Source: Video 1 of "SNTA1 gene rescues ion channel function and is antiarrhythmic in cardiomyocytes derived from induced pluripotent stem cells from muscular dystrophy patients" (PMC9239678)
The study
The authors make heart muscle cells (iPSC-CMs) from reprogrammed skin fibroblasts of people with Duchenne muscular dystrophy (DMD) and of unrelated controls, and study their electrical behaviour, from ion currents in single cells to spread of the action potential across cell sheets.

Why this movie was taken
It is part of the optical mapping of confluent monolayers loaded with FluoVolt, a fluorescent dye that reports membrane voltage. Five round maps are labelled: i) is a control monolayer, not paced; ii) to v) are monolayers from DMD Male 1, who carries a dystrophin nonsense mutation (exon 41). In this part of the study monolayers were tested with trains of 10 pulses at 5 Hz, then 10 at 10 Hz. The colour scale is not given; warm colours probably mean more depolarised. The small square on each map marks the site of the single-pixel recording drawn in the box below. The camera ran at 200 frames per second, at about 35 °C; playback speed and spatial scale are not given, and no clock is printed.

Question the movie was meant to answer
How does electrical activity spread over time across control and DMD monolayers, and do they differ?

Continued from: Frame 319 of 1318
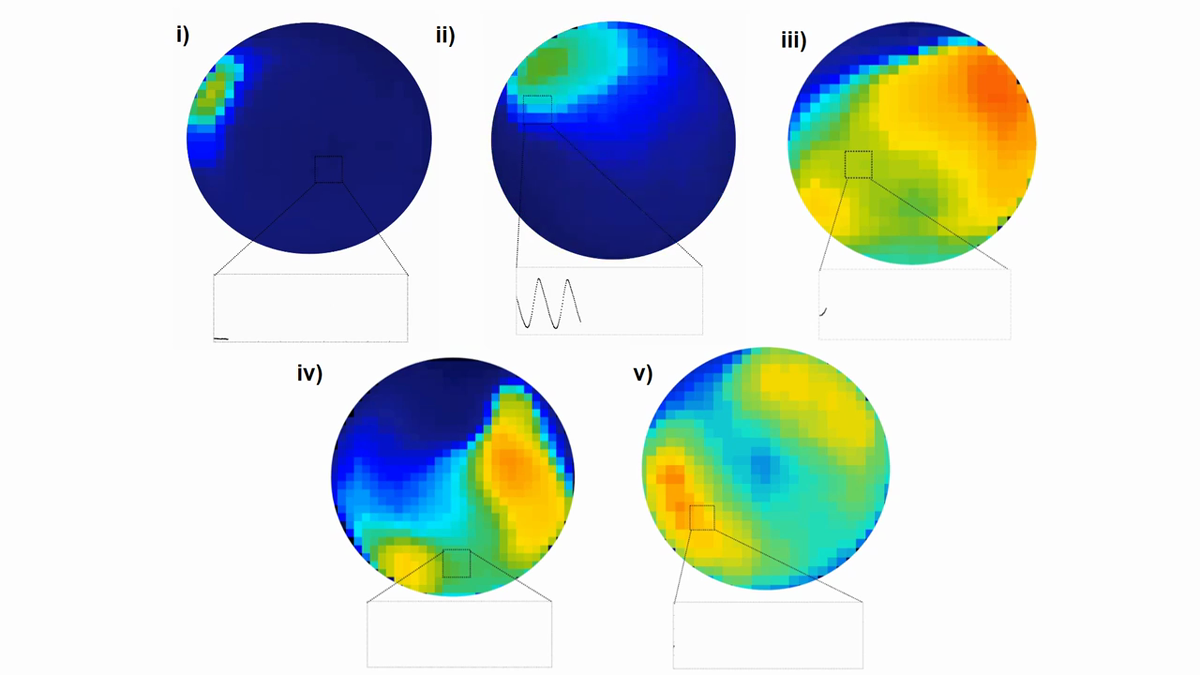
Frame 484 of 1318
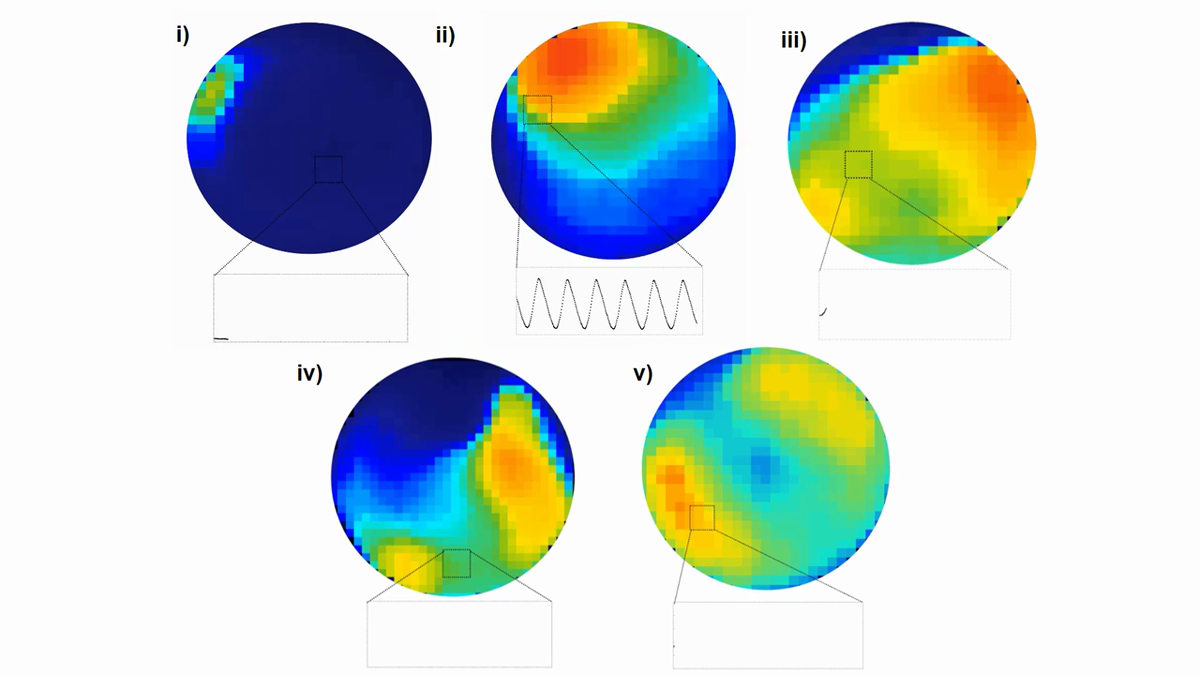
The DMD cells of sheet ii repeat the same fast rhythm, about 37 frames per cycle on the map, and the sampled site goes from two peaks to six. Peak heights stay nearly equal, with no alternation between strong and weak beats, so channel recovery and calcium cycling probably keep pace although the cells never reach a flat diastole. These six peaks match the complete trace that appeared when this clip began, so they are probably the same recording being redrawn.

Each wave starts in the upper left beside the still-depolarised left margin, passes clockwise around the edge with its middle ahead, and about 20 frames later excites that left margin again. The remaining part of each cycle is spent in slow, narrow spread back to the entry site. Re-entry through the left margin explains this link between the last and first tissue of every beat; a regular focus or captured pacing beside a line of block could also repeat it, because the return step is too narrow to resolve fully.

In the last cycle the front briefly steps backward before going on, which tissue cannot do at a sharp front and is probably a playback seam. The trace's lead over the map varies between beats, also probably a playback mismatch. The other sheets remain held.

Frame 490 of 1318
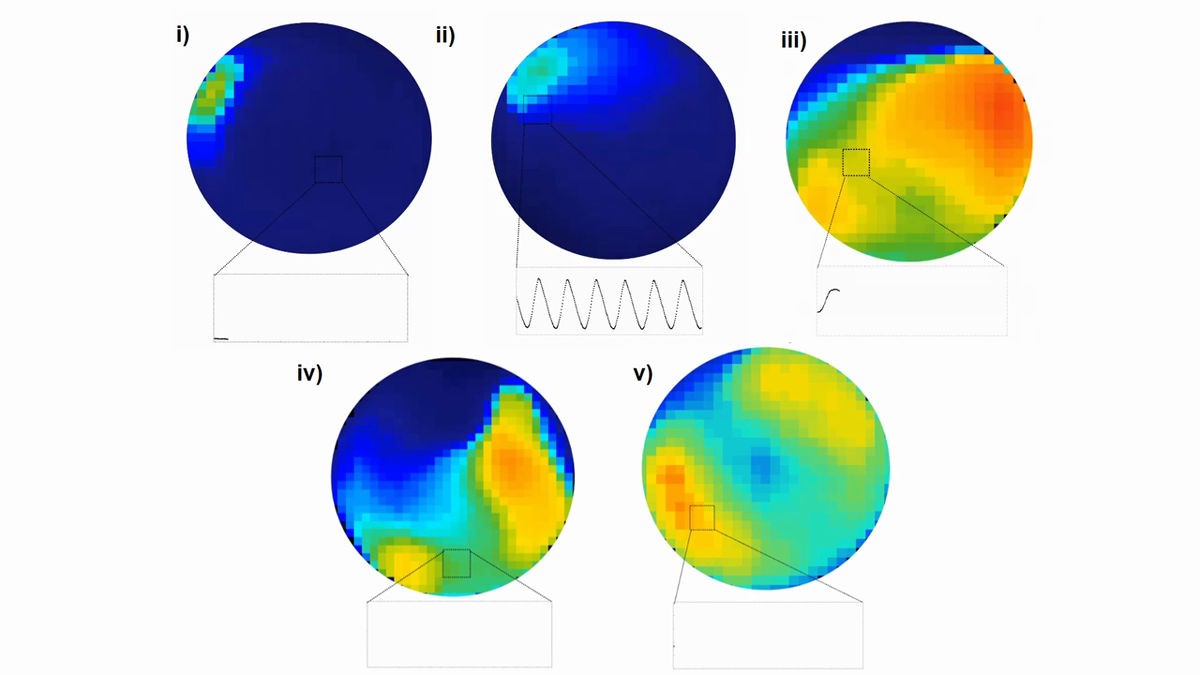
The DMD cells of sheet ii end their clip still in rhythm: recovery deepens from the upper-left cells and reaches toward the lower edge, and the sampled trace finishes near a trough. The map then jumps back to its opening image, so its sudden change to excited is a reset, not a beat.

Sheet iii changes to a slightly different still image at the same moment, and its trace gains a rounded peak all at once. This is a single step rather than gradual conduction, so it says nothing about how these cells pass current. If cool means depolarised here too, the crescent along the upper-left margin is excited tissue with a sharp border, and most of the sheet is recovered or recovering. Excitation and recovery therefore coexist in one sheet, as they would in re-entry or in slow conduction from a fast focus. Which way the crescent travels cannot be judged yet. Sheets i, iv and v remain held.

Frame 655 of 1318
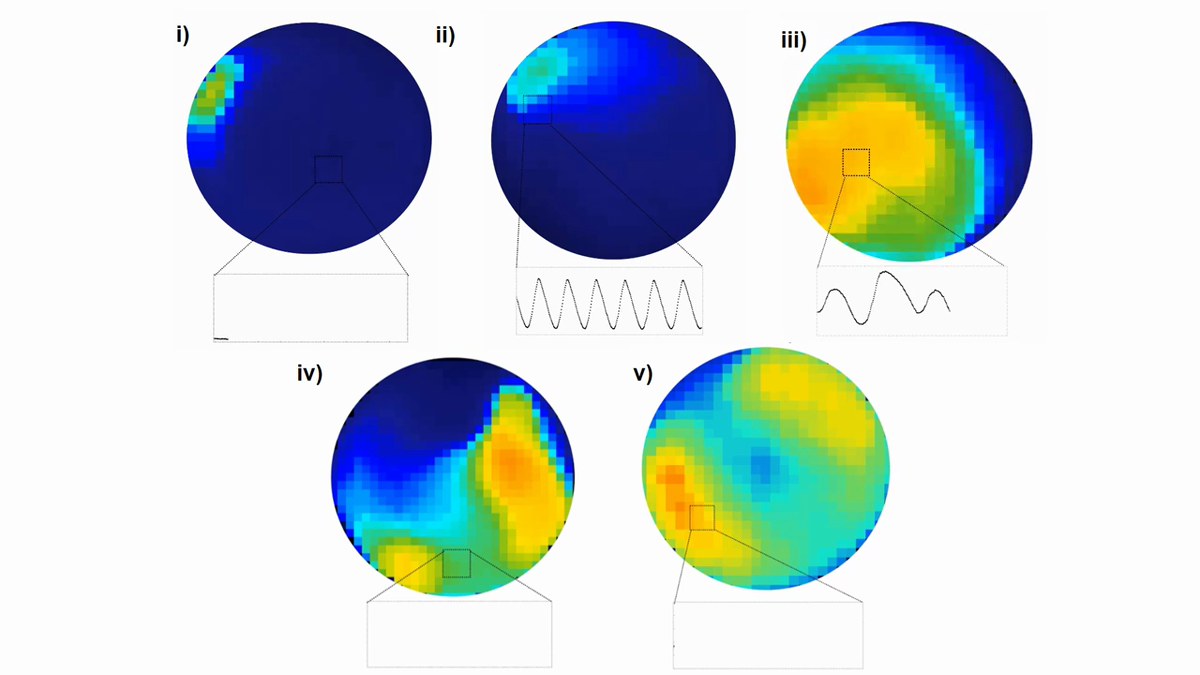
The DMD cells of sheet iii sustain a wave that circles the sheet, which is direct evidence of re-entry. Once the clip moves, at about frame 517, the excited crescent passes clockwise from the top along the right margin to the bottom, then up the left margin to the top again. It starts a second lap at about frame 573 and a third at about 635, so one turn takes roughly 60 frames. Cells ahead of the front have recovered by the time it returns, which is what lets the circuit continue; pacing or a focus at one fixed site would not carry a front round in this way.

Successive laps differ. The middle lap floods about two thirds of the sheet, whereas those before and after hug the margin and excite about a quarter. The sampled cells follow suit with a small, a tall and another small peak, without a flat diastole. They lie beside the lower-left region of weakest voltage swings, near where the wave pivots, so a weak lap may reach them mainly as gap-junction current. After a strong lap, sodium channels and calcium cycling have probably recovered less, which could limit the next. Three beats suggest alternans but cannot establish it. Sheets i, ii, iv and v are held.

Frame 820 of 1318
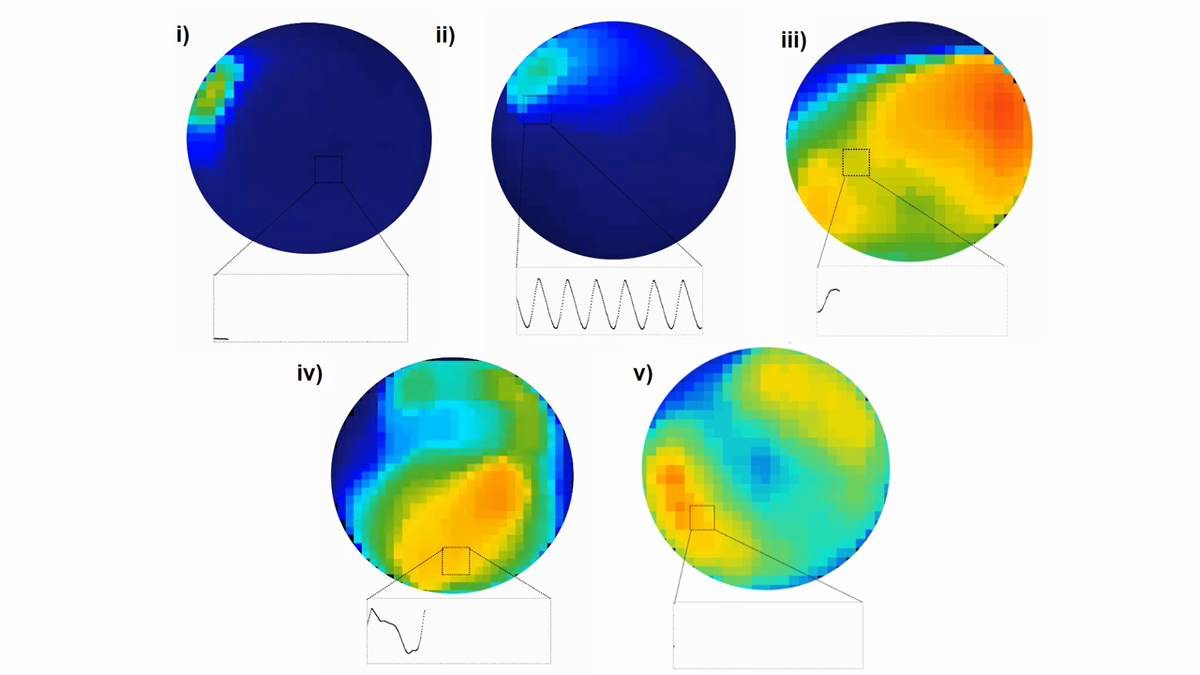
The DMD cells of sheet iii carry the circling wave up the left margin and into another strong lap, which again floods about two thirds of the sheet and gives the sampled cells a second tall beat. Strong and weak laps thus alternate, with the pattern repeating every two turns, about 120 frames. The circuit survives its weak laps, so re-entry and alternans coexist here. Its map and trace then reset.

Sheet iv is more fragmented. After a new still image, it starts to move at about frame 760. A recovered diagonal band with excited tissue on both sides gives way to recovered patches at the margins around an excited centre. Excitation next fills the lower left beneath a recovered arch, and a larger recovered area then forms toward the lower edge. Several wavefronts coexist and turn around more than one pivot, breaking where cells are still refractory, so the activity is less organised than in iii; uneven conduction of a fast rhythm could contribute.

The sampled cells peak, pause on a shoulder, fall, then fire steeply after a small foot; shoulder and foot may be gap-junction current from neighbouring waves. Sheets i, ii and v remain held.

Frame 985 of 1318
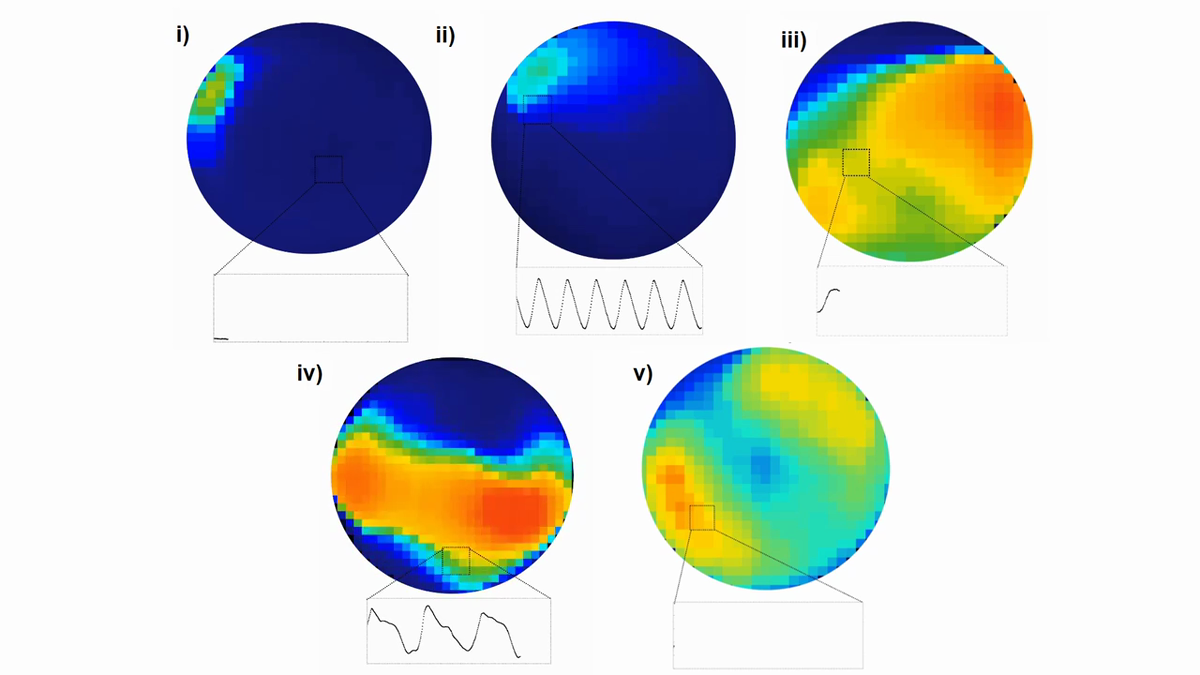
The DMD cells of sheet iv shift between fragmented and nearly synchronous activity. After most of the sheet has recovered, fronts sweep in from the margins and excite about nine tenths of it by frame 859. The upper right and top, excited last or least, are the first to look recovered. The waves do not stop there: recovery leaves an excited central strip, then the diagonal recovered band returns, and a second broad excitation spares only patches on the left and right. Uneven recovery after each large activation probably leaves excitable gaps through which fronts break up and re-enter.

The map then changes abruptly at about frame 950, when recovered tissue replaces excited tissue at the top in one step. This is probably a playback seam rather than conduction. In the following frames a front erodes the recovered top clockwise toward the right and lower right, leaving a band again. No single front can be followed round a whole turn, so this is better described as several unstable waves than as one circuit.

The sampled cells complete a tall second beat and a slightly lower third, with no flat diastole. Each decline carries a shoulder, probably because excited neighbours feed in gap-junction current, though a calcium-current plateau could look similar. The other sheets remain held.

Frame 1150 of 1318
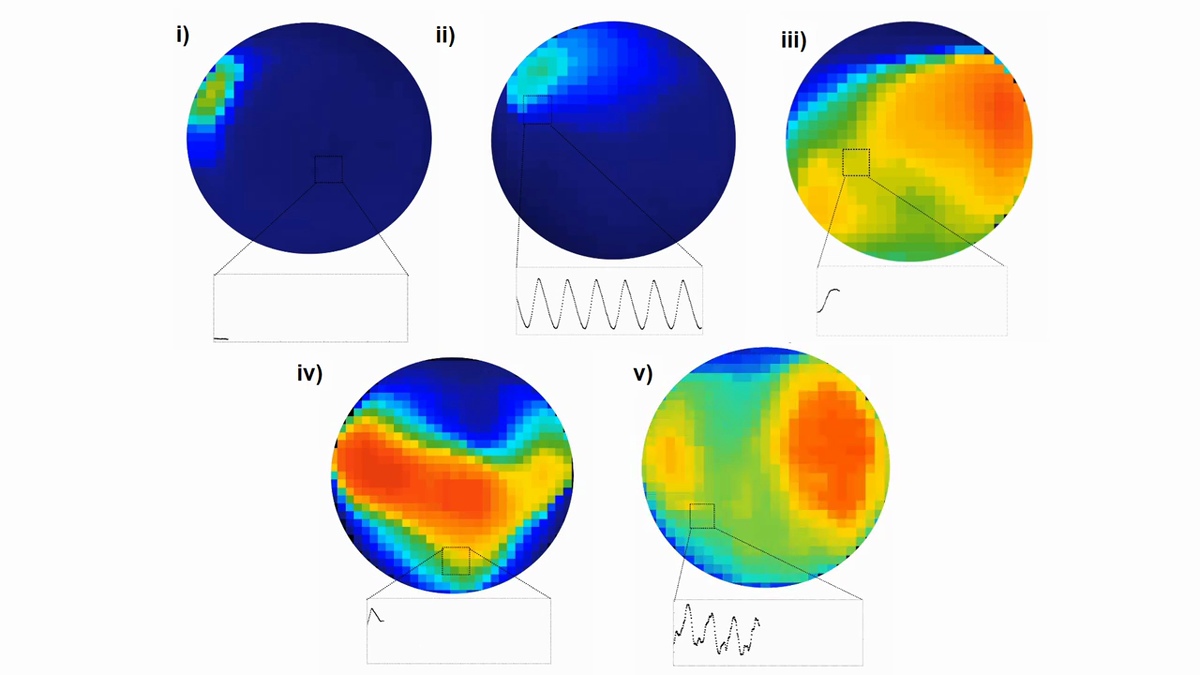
The DMD cells of sheet iv start a fourth beat at the sampled site before their clip resets at about frame 1030. The map sequence shown with it, with the centre becoming excited between recovered top and lower cells, matches the opening of this clip almost frame for frame. It is probably a replay, so it adds no evidence that the waves repeat.

Sheet v then plays from about frame 1050 and shows the fastest re-entry. Excitation circles clockwise along the margin, from the lower edge up the left side and over the top to the right side, then weakly through the lower right. Two such fronts share the sheet on roughly opposite sides, so each cell is excited about every 28 frames although one front needs about twice that to go round. Two stable pivots with the same sense of rotation, one right of the top and one at the left, anchor them. Recovered regions on the right and left return each cycle because they lie between the fronts.

The sampled cells fire four closely spaced beats without diastole. Peaks shrink slightly after the first, perhaps because sodium channels recover incompletely. Small humps between peaks may be gap-junction current from the passing fronts, though noise could contribute. The other sheets remain held.

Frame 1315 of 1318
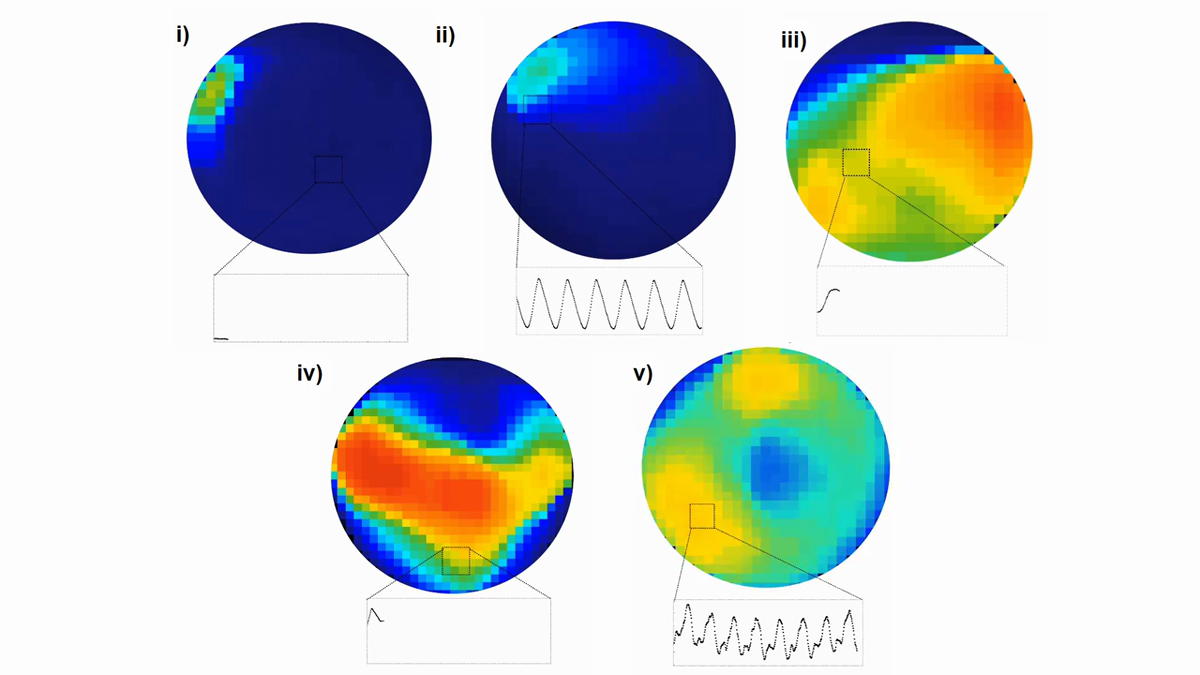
The DMD cells of sheet v keep up the same two-front rotation to the end of this stretch, and the sampled site goes from four peaks to eight without a flat diastole. On the map each cell is excited about every 28 frames, with nearly the same sequence each time: recovered right and left sides give way as fronts pass clockwise over the top and along the lower and left margins, and the centre is excited briefly after the right side. The pivots stay near the same places, so the circuit is stable, unlike the shifting waves of iv. A small backward step at about frame 1256 is probably a playback seam.

Peak height settles after its early decline and rises slightly at the end, with no alternation, so channel recovery and calcium handling probably reach a steady balance. Humps persist between beats, keeping local current from the passing fronts plausible. The trace beats about every 36 to 40 frames, slower than the map, so the two are played at different rates and a map cannot be matched to a trace phase.

Sheets i to iv are held. The control rested between beats and the DMD sheets did not, but different pacing histories could contribute, so these examples alone cannot assign the cause to dystrophin loss.

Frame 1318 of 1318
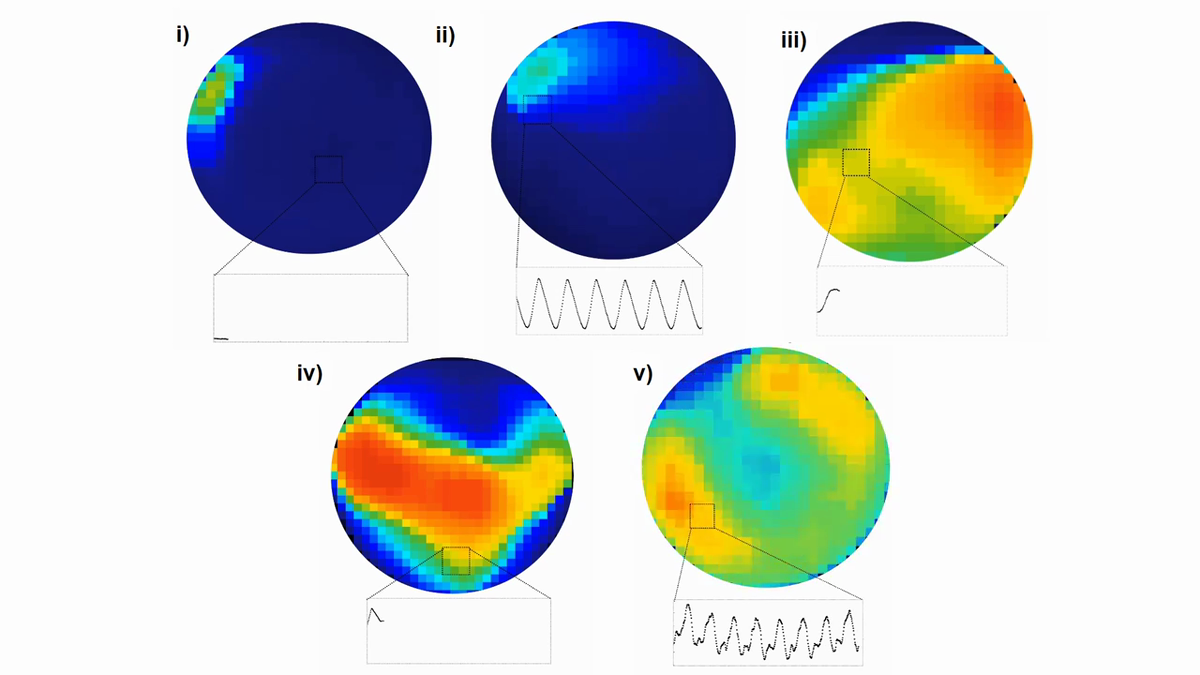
The DMD cells of sheet v are continuing the same clockwise rotation as the recording ends. The central cells lose voltage, and recovery extends from the top along the right margin and deepens on the left flank. One front lies at the upper-left margin, with recovered tissue ahead of it along the top, the direction it took in earlier cycles. The same step, from an excited centre to two recovered sides, occurred one cycle earlier. The sampled trace also gains a few points, so this is ongoing activity rather than a reset of the clip.

Excitable tissue thus still lies in front of the wave at the last frame, which is the condition for re-entry to go on. Sheet v ends with its regions at different voltages and no visible termination of its fast activity. Sheets i to iv remain held.

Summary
Each sheet of iPSC-derived heart muscle cells works as an electrical network. Inward current, probably mainly sodium, fires each cell, gap junctions recruit its neighbours, and refractoriness normally stops the wave at the edge. The panels play in turn, and no clock is printed, so times are frame numbers.

The control (i, frames 1–241) is crossed by one broad wave per beat, repolarises in the same order and rests in a flat diastole. DMD sheet ii (244–487) repeats a wave about every 37 frames without diastole; it starts in the upper left beside the left-margin cells that were excited late and are still depolarised. Sheet iii (517–736) carries a wave clockwise around the sheet, about 60 frames per turn, with strong and weak laps alternating. Sheet iv (760–1027) holds several unstable fronts and twice excites most of its cells. Sheet v (1050–1318) is circled clockwise by two fronts at once, exciting each cell about every 28 frames.

Wave directions assume that cool means depolarised. Sharp fronts in that direction and slow recovery in the other support this in every sheet. Maps and traces run at different rates in several panels, and clip iv appears to loop (seam near 950), so its last frames repeat its first.

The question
Yes, for these examples. The control excites as one tissue, shows no circulating front and rests between beats. All four DMD sheets fire without a flat diastole. Re-entry is directly visible in iii (complete turns, 517–736) and v (1050–1318). Sheet iv shows several breaking waves, without one stable circuit. In ii, re-entry through the left margin is plausible, but a focus or captured pacing beside a line of block is not excluded.

The DMD examples come from one patient, their pacing history is not shown, and time axes may differ. The movie therefore shows that DMD sheets can sustain re-entry, not how often, at what conduction velocity, or whether dystrophin loss is the cause.

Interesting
1. Sheet iii alternates strong laps (about two thirds of the sheet excited) with weak ones (about a quarter) while the circuit survives (517–736). Incomplete recovery of sodium channels or calcium cycling after each strong lap could cause this; alternans that differs between regions is thought to promote wavebreak and re-entry (PMC3877395). Confidence is high for the rotation, moderate for alternation over about four laps, low for the cause. Longer dual voltage–calcium recordings would test it.

2. Sheet v sustains two fronts turning the same way around two stable pivots (1050–1318). Fixed patches of poor coupling or scarce sodium channels could anchor them. Confidence is moderate to high for the pattern, low for the cause. Mapping connexin-43 and sodium channels at the pivots, and looking for small gaps in the sheet, would test it.

3. In sheet ii, the last and first cells of each beat are neighbours, separated by a narrow zone of intermediate voltage (244–487). In another heart cell line, re-entry often turned around thin lines of conduction block (PMC6004038), so a marginal circuit of this kind is a candidate. Confidence is moderate for the path, low for the cause. Cutting the left margin should stop a circuit but not a focus; stopping pacing would test capture.

